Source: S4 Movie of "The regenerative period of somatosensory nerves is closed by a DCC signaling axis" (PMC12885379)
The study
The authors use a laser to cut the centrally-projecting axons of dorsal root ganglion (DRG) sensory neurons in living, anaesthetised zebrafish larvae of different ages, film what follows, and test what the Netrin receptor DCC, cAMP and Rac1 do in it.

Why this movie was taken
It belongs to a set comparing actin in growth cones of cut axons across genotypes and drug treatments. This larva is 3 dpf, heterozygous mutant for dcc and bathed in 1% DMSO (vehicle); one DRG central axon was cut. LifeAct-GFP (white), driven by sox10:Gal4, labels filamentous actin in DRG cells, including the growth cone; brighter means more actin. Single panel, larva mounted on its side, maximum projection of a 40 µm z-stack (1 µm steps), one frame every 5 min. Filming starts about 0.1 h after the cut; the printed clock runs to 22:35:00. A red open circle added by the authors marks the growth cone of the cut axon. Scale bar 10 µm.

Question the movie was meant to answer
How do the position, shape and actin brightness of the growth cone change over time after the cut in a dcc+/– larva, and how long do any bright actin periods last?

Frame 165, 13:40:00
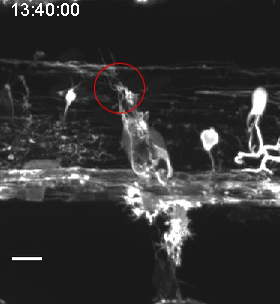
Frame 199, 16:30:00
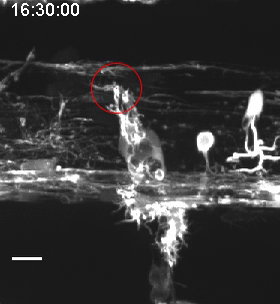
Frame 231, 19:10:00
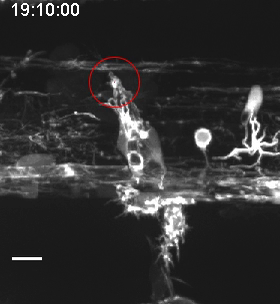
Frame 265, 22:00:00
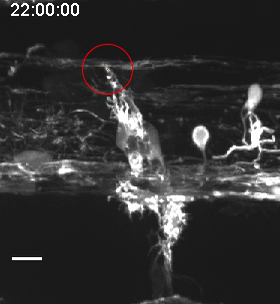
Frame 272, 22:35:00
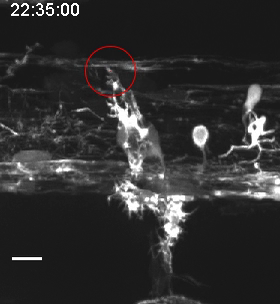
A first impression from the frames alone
Stalled growth cone keeps F-actin for about four hours, then loses it abruptly as a slender tip leaves. Seen: actin near the mark flickers bright from about 14:50, is nearly continuously bright from 15:40 to 19:30, and falls by about half within one 5-min interval as the tip advances and the focus stays on the shaft. Known: invasive actin in pioneer axons lasts about 40 min and about 26 min in cut wild-type axons (papers cited in the notes). Inference: switching the actin structure off, rather than building it, may be the faulty step when DCC is reduced; the sharp end suggests a switch rather than slow decay. Glial actin and saturation could inflate the duration.

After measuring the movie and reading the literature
Tracking mark exaggerates a sudden actin loss
In one regrowing fish sensory axon with reduced DCC, a bright actin patch lasts for hours just below the spinal tract, but its loss looks more sudden than it was because the hand-placed mark left the patch while the patch shrank over minutes and then faded more slowly.

First, what could not be tested. The idea that reduced DCC impairs an actin off-switch needs a neuron-only label, unsaturated stacks, a Rac1 sensor and many siblings. None is available, and this is one ending in one larva. The test that could be run, whether the tissue itself halves in one 5-min interval, came out against the first reader, though not cleanly.

The long bright period is real. At the authors' mark it lasts 125 min in a small disk and 240 min in a wide one; at one fixed spot on the brightest, ventral part of the patch it lasts about 300 min. Saturation flattens it. It is not special to reduced DCC in these movies: 3 of 3 others with a measured scale have a period of at least 110 min, including wild type.

The ending is less abrupt than the mark suggests. The mark's steepest step, -40% into frame 233, coincides with a 1.1 µm move, and the tissue at the old position changes -2%. At frame 236 the mark hops 4.5 µm to a thin tip already at the tract. The growth-cone centre was clicked by hand in each frame.

Evidence against a pure artefact is substantial. From frame 230 to 232 five of five fixed spots dim, the two dorsal ones by 35-43%, and bright area falls from 8.4 to 2.8 µm². A small focus dip overlaps these frames, and area recovers to 5.9 µm² at frame 235. Fixed spots dim again by 7-32% at frame 236. Across frames 151-260, 5 of 10 large mark falls have little or no fall in the same tissue and 5 have real dimming. I read this as a patch that contracts, leaves a ventral remainder that fades over about an hour, and a mark that exaggerates the edge.

Other endings vary: about 20 min in S5 with a moving mark, about 55 min once in S6, and one 5-min collapse in S6 with a still mark (9.1 to 2.0 µm²). Real fast collapse therefore occurs, in 1 of 3 endings checked, in a wild-type-background larva given a Rac1 inhibitor.

The paper already reports longer DREZ actin peaks in dcc+/- (69 against 41 min) and probably plots this larva, with a gradual decline. Restoring DCC shortens peaks (Fig 6). The same group had already placed the defect in persistence (PMC6996490). What remains is a caution about durations scored at a hand-placed point.

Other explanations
1. Real rapid loss of actin in the cone, as the first reader says. For: dorsal spots fall 35-43% in 10 min and the high-intensity area falls by two thirds. Against: partial recovery at 235, bright ventral remainder, -2% at the steepest step. About 20% as the main account. Even if true it would be one ending and would not show a DCC-dependent switch, since no Rac1 or DCC activity was measured.
2. The persistent patch is at least partly satellite glia. The label marks neurons and glia; the authors could not exclude glia in a related mosaic test. Not testable in a one-colour projection; about 25%, not exclusive of the others.
3. Focus or bleaching as sole cause: under 5%; other tissue falls about 7% in 231-232 and recovers, and the whole-frame mean drifts slowly.
4. Saturation hiding an earlier decline and sharpening the edge: contributes; cannot be excluded from these display-scaled frames.

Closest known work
PMC12885379 (source, opened): nearest; same long actin periods in dcc+/-, scored and plotted; peak endings not analysed. PMC6996490 (opened): cut axons have peaks of 26.31 ± 2.68 min against about 40 min in development, and active Src lengthens them to 78.95 ± 9.11 min without changing number or start, so persistence rather than building is already the stated step. PMC6362287 (opened): Lifeact concentrates at the cone centre at the DREZ, then disperses after entry; same order of events, in uninjured pioneer axons. PMC5388532 (search abstract only, not opened): PAK1 and cortactin drive invadopodia turnover in cancer cells. What is left as new is small: in one movie a fixed patch outlasts the score taken at a moving click.

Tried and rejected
Duplicated frames (none); drift (a few px over the window, corrected); bleaching (slow). Withdrawn from my first draft: that the 18:30 gap is purely a mark hop (the tip itself dims 32%); that one fixed disk stands for the whole node (dorsal spots fall 35-43%); that the mark is nearly still in the S5 ending (it moves about 3 µm relative to registered tissue in frames 199-203); counts using S8 and S9 (scale unmeasured) (all). Not possible here: neuron-only label, unsaturated stacks, Rac1 sensor, sibling cohort.

